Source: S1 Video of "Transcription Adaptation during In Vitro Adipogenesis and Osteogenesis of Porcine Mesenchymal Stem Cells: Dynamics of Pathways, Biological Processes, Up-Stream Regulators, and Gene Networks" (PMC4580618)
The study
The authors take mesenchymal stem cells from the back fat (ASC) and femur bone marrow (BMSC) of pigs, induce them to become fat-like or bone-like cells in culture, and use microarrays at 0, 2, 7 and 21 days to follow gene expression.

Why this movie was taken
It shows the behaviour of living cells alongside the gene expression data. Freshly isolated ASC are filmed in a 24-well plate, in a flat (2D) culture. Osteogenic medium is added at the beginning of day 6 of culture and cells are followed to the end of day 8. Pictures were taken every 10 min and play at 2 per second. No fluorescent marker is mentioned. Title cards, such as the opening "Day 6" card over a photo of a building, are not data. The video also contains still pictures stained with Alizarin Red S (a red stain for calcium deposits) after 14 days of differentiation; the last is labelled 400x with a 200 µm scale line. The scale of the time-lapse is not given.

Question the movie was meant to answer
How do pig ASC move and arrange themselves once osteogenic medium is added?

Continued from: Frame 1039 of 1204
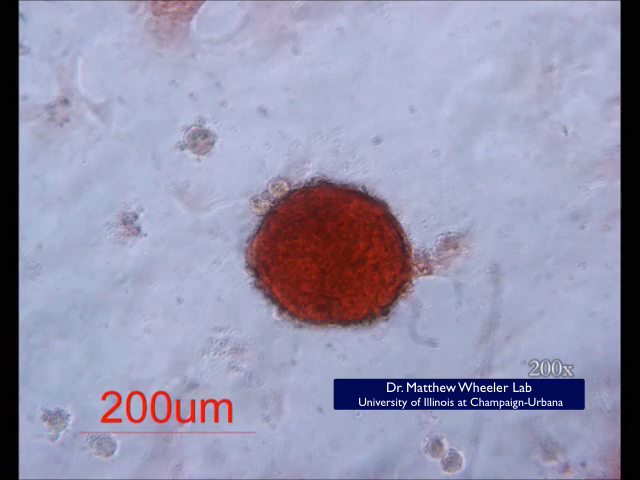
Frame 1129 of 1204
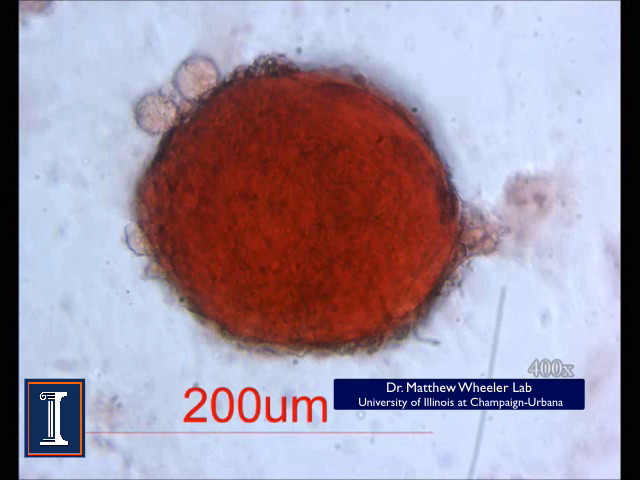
By day 14 of induction, this mineral-bearing nodule is a raised, three-dimensional body coated by a thin cellular or matrix layer. The 400x still shows the same nodule as the 200x view, matched by its two attached pale bodies and side strand, so the change is magnification, not growth; both scale lines give about 185 µm. The nodule's outline is sharp while the surrounding layer blurs, as expected if tissue has rounded up above the plastic.

Alizarin Red S stain is finely mottled across the nodule, perhaps where cells interrupt calcified matrix, but individual cells cannot be resolved. A stained outer shell could look similar in projection. The bumpy dark rim and small bodies along the strand probably include cells or fragments that keep the nodule tethered. The pale bodies, about 25 µm across, fit large rounded cells and stain only faintly, so calcium is concentrated in the nodule. Their viability, and osteoblast identity, remain unknown.

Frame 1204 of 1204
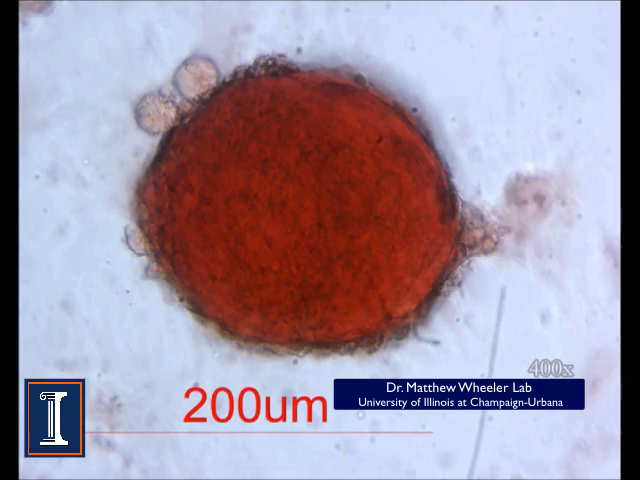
The mineral-bearing nodule does not change over this interval: the same 400x still of the stained day-14 culture is held to the end, with its rim, pale bodies and side strand all in place. No culture time passes, so the stillness says nothing about whether the nodule's cells are alive or still depositing calcium.

Taken together, the movie shows pig fat stromal cells on osteogenic medium forming patches and aligned sheets that repeatedly open and close. In the last field, a sheet peels into dense bodies while stranded cells crawl over the cleared plastic. By day 14, calcium is concentrated in compact nodules. Contraction probably creates crowded, matrix-rich aggregates that favour mineral, but the unfilmed days in between leave that link a guess. Without an uninduced control, neither the contraction nor the mineral can be credited to the medium, and the stain alone cannot establish bone identity.

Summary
Pig fat stromal cells grip the plastic with adhesions and pull on one another and their shared matrix, so their arrangement probably reflects a balance between crawling and actomyosin contraction. From day 6 of culture, when induction began, scattered cells gathered into islands with aligned cells, and one group repeatedly tightened and relaxed (frames 142–259). In a second field, about a day into induction, islands spread into a nearly continuous sheet whose gaps opened and closed (262–460). In a third field, labelled day 8 from its opening frames, the sheet peeled and recoiled in abrupt steps into opaque masses (463–559). Later on day 8, stranded cells crawled and formed loose colonies, while the opaque masses left the view and smaller aggregates persisted, alternately loosening and tightening (559–754). The filming then stops. Stills after 14 days of induction, about culture day 20, show Alizarin Red S calcium stain concentrated in compact nodules (898–1204). Cuts between fields mean this sequence was not followed in one cell group.

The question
The movie answers this partly. After osteogenic medium was added, the cells crawled, gathered into islands (142–259) and joined into aligned, restless sheets (262–460). One sheet then contracted into dense bodies (463–559), and remaining cells moved individually beside aggregates (559–754). The arrangement is therefore dynamic, with no stable pattern by the end of day 8. The cuts prevent tracking across fields, the time-lapse scale line has no legible value for speeds, and there is no uninduced control, so the medium cannot be credited from this movie alone. In earlier pig work, ASC in osteogenic medium moved into large clusters that became nodules, whereas ASC in adipogenic medium and BMSC in either medium did not (PMC3296722), which suggests that both medium and cell source matter. The stills (898–1204) show that nodules hold calcium, but not that they came from the filmed aggregates.

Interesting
First, the sheet detached in sudden steps (frames 463–559), several complete within three frames, half an hour at most at the stated picture rate. Stored tension may exceed anchorage. I am fairly sure of the collapse, less of its cause: handling could contribute, but a long unrecorded gap is unlikely because cells elsewhere in the field changed no more than usual across these steps. Human mesenchymal sheets condense through ROCK even before induction (PMC8470239). Test with continuous imaging, traction force microscopy, blebbistatin or a ROCK inhibitor, and uninduced wells.

Second, cells recolonised the cleared plastic while nearby aggregates persisted (559–754). The surface still supported adhesion, so the two groups may differ in cohesion or contractility, or simply in local density. I am confident they coexist, unsure why. Label and track cells, then compare cadherin, integrin and RUNX2 in each group.

Third, calcium occupies compact nodules, with weak stain in their surroundings and attached pale bodies (898–1204). Aggregation may favour mineralisation: in human cell sheets, mineral by day 15 was confined mainly to condensed areas (PMC8470239). Calcification of dying cores is also possible. I am confident of the location, unsure of the mechanism. Follow one aggregate to day 14, then section it for calcium, viability, collagen and osteocalcin.

